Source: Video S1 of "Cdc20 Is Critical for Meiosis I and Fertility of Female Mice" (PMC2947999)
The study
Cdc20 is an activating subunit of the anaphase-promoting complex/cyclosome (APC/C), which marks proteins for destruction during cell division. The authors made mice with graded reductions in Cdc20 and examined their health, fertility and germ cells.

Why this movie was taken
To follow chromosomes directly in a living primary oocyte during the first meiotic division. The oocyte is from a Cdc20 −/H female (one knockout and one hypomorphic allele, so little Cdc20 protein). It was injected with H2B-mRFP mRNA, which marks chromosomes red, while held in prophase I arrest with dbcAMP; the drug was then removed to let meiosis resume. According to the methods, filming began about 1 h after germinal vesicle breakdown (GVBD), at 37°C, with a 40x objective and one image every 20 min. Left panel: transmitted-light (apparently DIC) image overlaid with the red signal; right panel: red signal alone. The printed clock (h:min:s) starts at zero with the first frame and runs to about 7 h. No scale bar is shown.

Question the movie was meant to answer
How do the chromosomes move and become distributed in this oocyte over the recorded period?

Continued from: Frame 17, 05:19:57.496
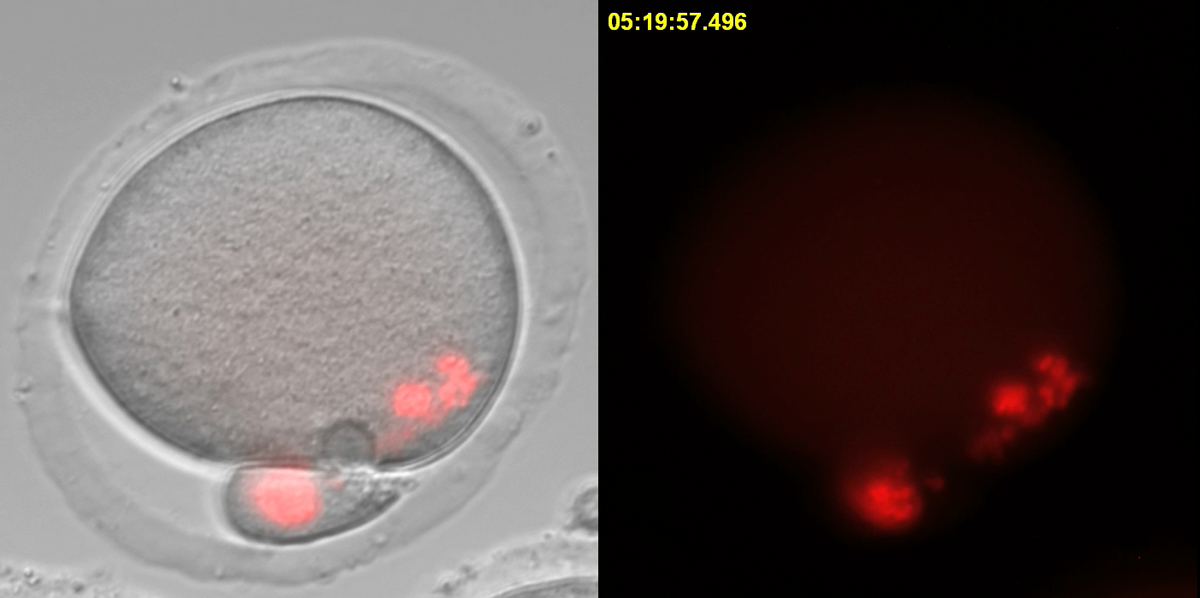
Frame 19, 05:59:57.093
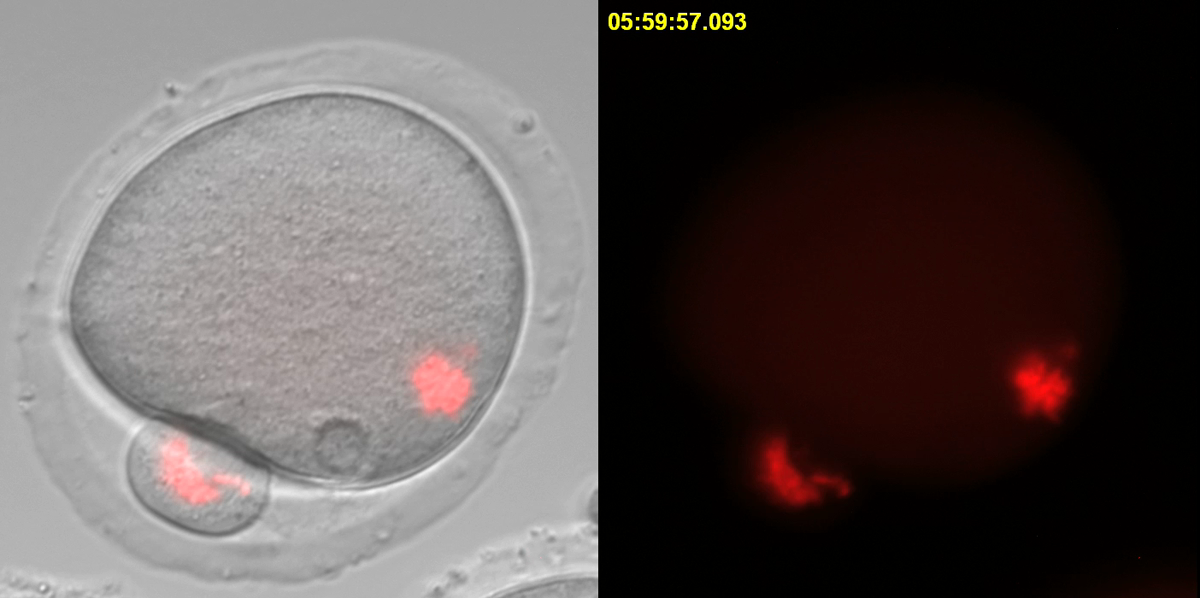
The egg is regathering its chromosomes as meiosis II proceeds, probably because microtubules of a new spindle are congressing them. Within 20 min the scattered H2B-mRFP bodies close into an open, ring-like cluster with one small body left on the polar-body side; by 6 h they form a compact, lobed mass. In other mouse oocytes this congression takes about 70 min (PMC6680117), so the pace is ordinary. The same study saw no ring stage in prometaphase II, so the open centre may be unusual, or simply a loose group seen in projection. No edge-on plate appears, so this is still probably prometaphase II. A faint outlier now lies on the opposite side, but whether it is the same body cannot be traced.

The polar body loses its drawn-out neck, rounds up and shifts along the egg by about a quarter of its diameter, nearly all in the last 20 min. The midbody link has probably been cut or greatly loosened. Its chromosomes spread into a curved band with a thin arm, and the stray chromatin is no longer separate: it probably joined this set, though overlap could hide it. Chromosome numbers remain unknown.

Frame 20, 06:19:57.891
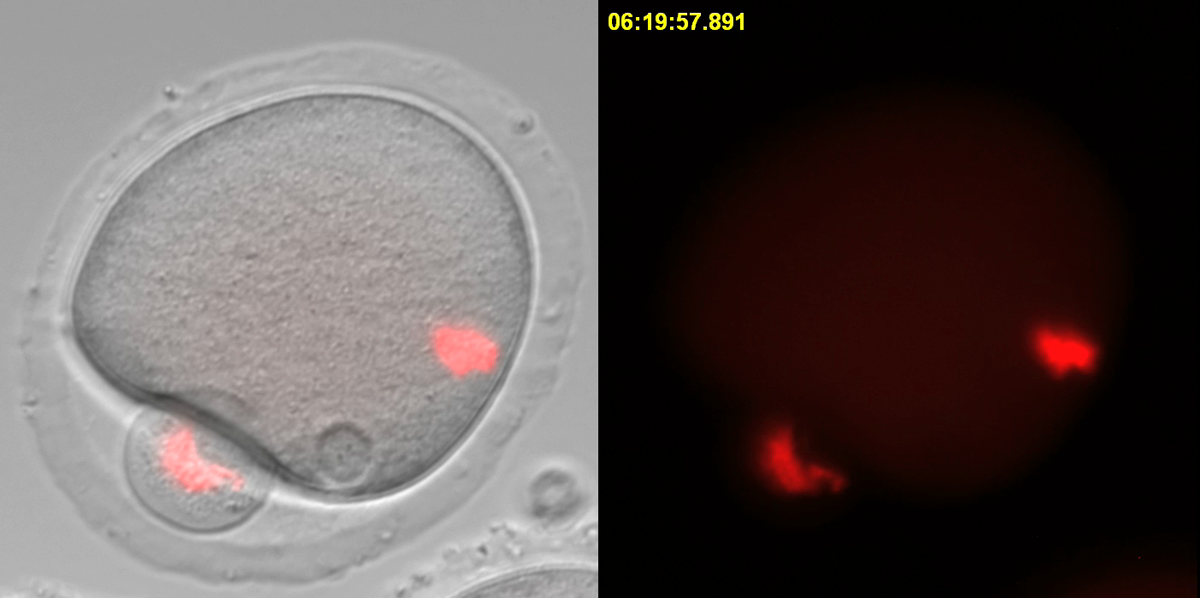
The egg's chromosomes are being drawn into a tighter group, probably as a bipolar meiosis II spindle takes hold. Within 20 min the lobed H2B-mRFP mass becomes smaller, brighter and longer than wide, and the faint outlier is no longer separate; it probably joined the group, though it could have left focus. The long axis now points almost straight at the nearest cortex. If this is a forming plate seen from the side, the unlabelled spindle would lie roughly along the cortex, as it usually does in mouse eggs at metaphase II. The mass is still thick and uneven, so alignment looks incomplete, and tilt or focus could contribute.

The group also moves about a tenth of the egg's diameter, mainly along the cortex away from the polar body and slightly nearer the surface, perhaps by spindle drift or actin-driven positioning.

The polar-body chromosomes keep their curved band and thin arm. Regathering is what prometaphase II should bring, but it does not show that the egg has the correct chromosome number.

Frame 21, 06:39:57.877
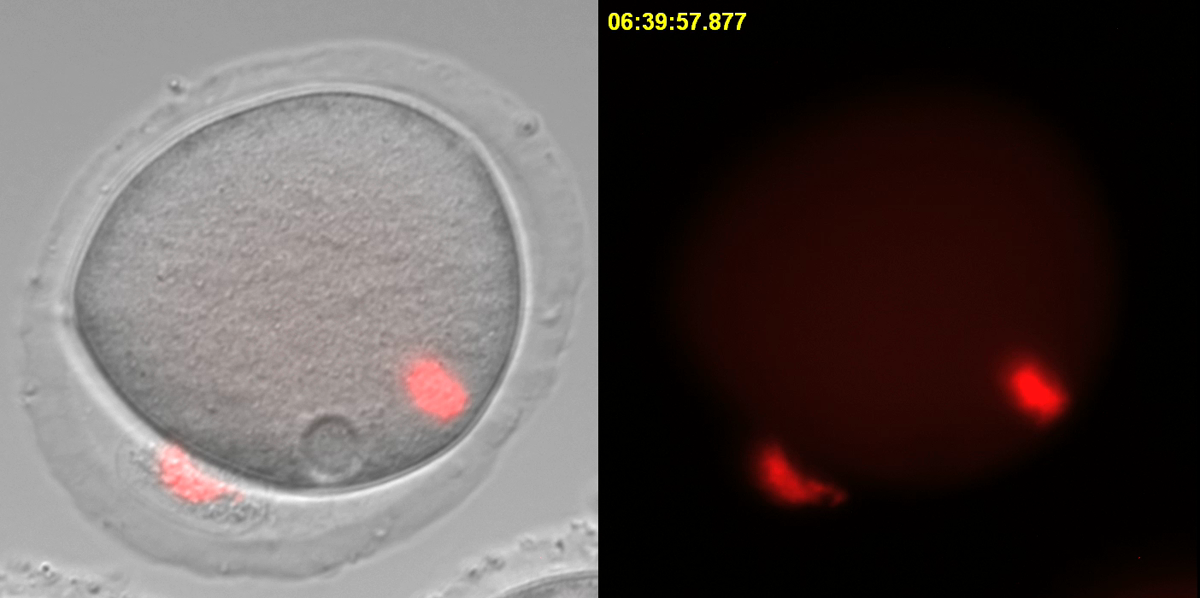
The first polar body has probably lysed or collapsed. Its smooth, round boundary is lost within 20 min, leaving a granular crescent against the egg, and the egg's deep indentation springs out into a nearly smooth curve as the pressing cell gives way. First polar bodies commonly degenerate in mice, so this need not reflect scarce Cdc20. Their chromosomes persist as the same band and thin arm, flattened along the egg surface.

The egg's own chromosomes remain one compact, smoother-edged group, still without separating, as expected for an approach to metaphase II, where Emi2 normally restrains APC/C. The long axis points nearly perpendicular to the cortex, so this could be a plate on a spindle lying along it, although slight blur may hide unaligned chromosomes. The group slides back towards the polar body by about a tenth of the egg's diameter, reversing the last shift. The round cytoplasmic inclusion moves much less, so whole-egg rotation alone does not explain this; spindle drift and egg rounding probably contribute.

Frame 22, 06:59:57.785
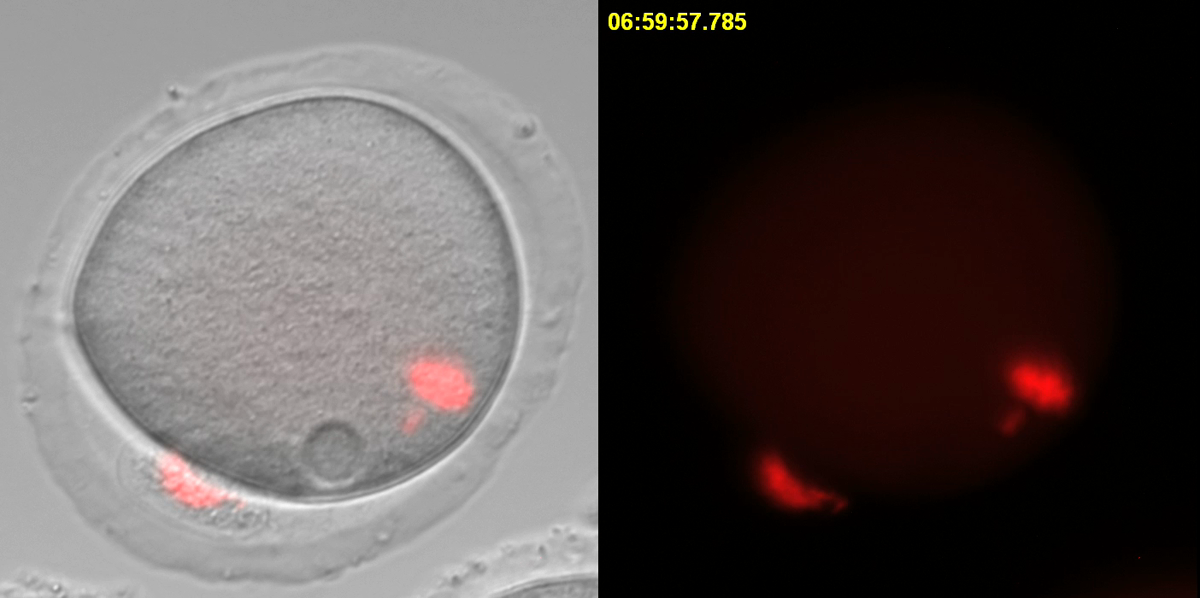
The egg ends the recording with its meiosis II chromosomes mostly gathered but not all aligned. Within 20 min the main H2B-mRFP group becomes dimmer and lumpier at about the same length and width, and a small, elongated body appears beside it towards the polar body, about a tenth of the egg's diameter from the group's centre. It lies off the group's broad face, roughly along the expected spindle axis, so it is probably a chromosome or single chromatid pulled towards a pole. It may instead have been hidden or out of focus before. One small body on one side does not suggest anaphase II. In other mouse oocytes chromosomes finish congressing within about 70 min of entering prometaphase II (PMC6680117); this egg is at least 100 min past its scatter, so a straggler now is late, though not beyond doubt abnormal.

The collapsed polar body's chromosomes keep their shape. Over 7 h, this Cdc20-poor oocyte separated its chromosomes and extruded a polar body, but with probable lagging chromatin and a late unaligned body. Missegregation is plausible, though chromosome number and a causal link to scarce Cdc20 remain unproven without counts or controls.

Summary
When meiosis resumes, a spindle gathers the bivalents. APC/C–Cdc20 then triggers destruction of securin and cyclin B1, so separase can cut arm cohesin and part the homologs. In this Cdc20-poor oocyte, loose chromosomes near the cortex kept their spread for about 2 h, then packed into a tight group by 3 h 20 min, without a clear plate. The group pulled into two linked clumps by 3 h 40 min, probably early anaphase I, lying along the cortex. By 4 h two parallel sets were well apart, and the pair had moved so that their axis met the cortex steeply. One set entered a polar body, nearly pinched off at 4 h 20 min. Streaks between the sets gave way to a stray H2B-mRFP body by 5 h. The egg's chromosomes scattered at 5 h 20 min and regathered by 6 h, as in normal prometaphase II (PMC6680117). The polar body rounded up, then collapsed by 6 h 40 min. At 7 h, a small chromatin body lay outside the egg's main group.

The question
The movie answers the question clearly for bulk movement and only partly for distribution. The chromosomes gather into one group (2 h to 3 h 20 min), separate into an egg set and a polar-body set (3 h 40 min to 4 h 20 min), and do not rejoin. Faint chromatin between the sets at 4 h 20 min, followed by the compact stray body at 5 h, suggests lagging; that body later probably joined the polar-body set. The egg set scatters, regathers (5 h 59 min) and ends with one body outside the group (final frame). Unequal distribution is plausible, but chromosomes cannot be counted. A second Cdc20 −/H oocyte in the same study (Video S2) also leaves chromatin between its sets and a small body outside the egg's group, so this is not a single-cell oddity; without a wild-type control, neither shows that scarce Cdc20 is the cause.

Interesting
1. Anaphase was visible about 4 h 40 min after GVBD, if the stated start time holds, without an unmistakable plate. Mouse oocytes in another study reached it at 7–9 h (PMC6168559), so some bivalents may have been unaligned, despite scarce Cdc20. Confidence is low, because tilt could hide a plate, strains differ and filming may have begun later than stated. Imaging kinetochores, tubulin and fluorescent securin in 3D, beside wild-type oocytes, would test this.

2. Between 3 h and 4 h 20 min, the round inclusion moved from near the egg's centre towards the division site by over a quarter of its diameter. Rotation within the image plane would barely shift it, so cytoplasmic flow may accompany division, though a roll of the egg out of that plane could look similar. The displacement is clear, but its cause is uncertain. Faster granule tracking in 3D, with and without Arp2/3 or myosin inhibition, would test it.

3. The body outside the egg's group at 7 h could be a single chromatid from early cohesin loss, or a whole chromosome that failed to align. Its H2B-mRFP signal is only several percent of the main group's, which suits one or two chromosomes, but blur and clipped brightness prevent telling a chromatid from a chromosome. Confidence in its presence is moderate and in its identity low. Monastrol spreads with kinetochore labelling, in mutant and control eggs, would count and identify it.

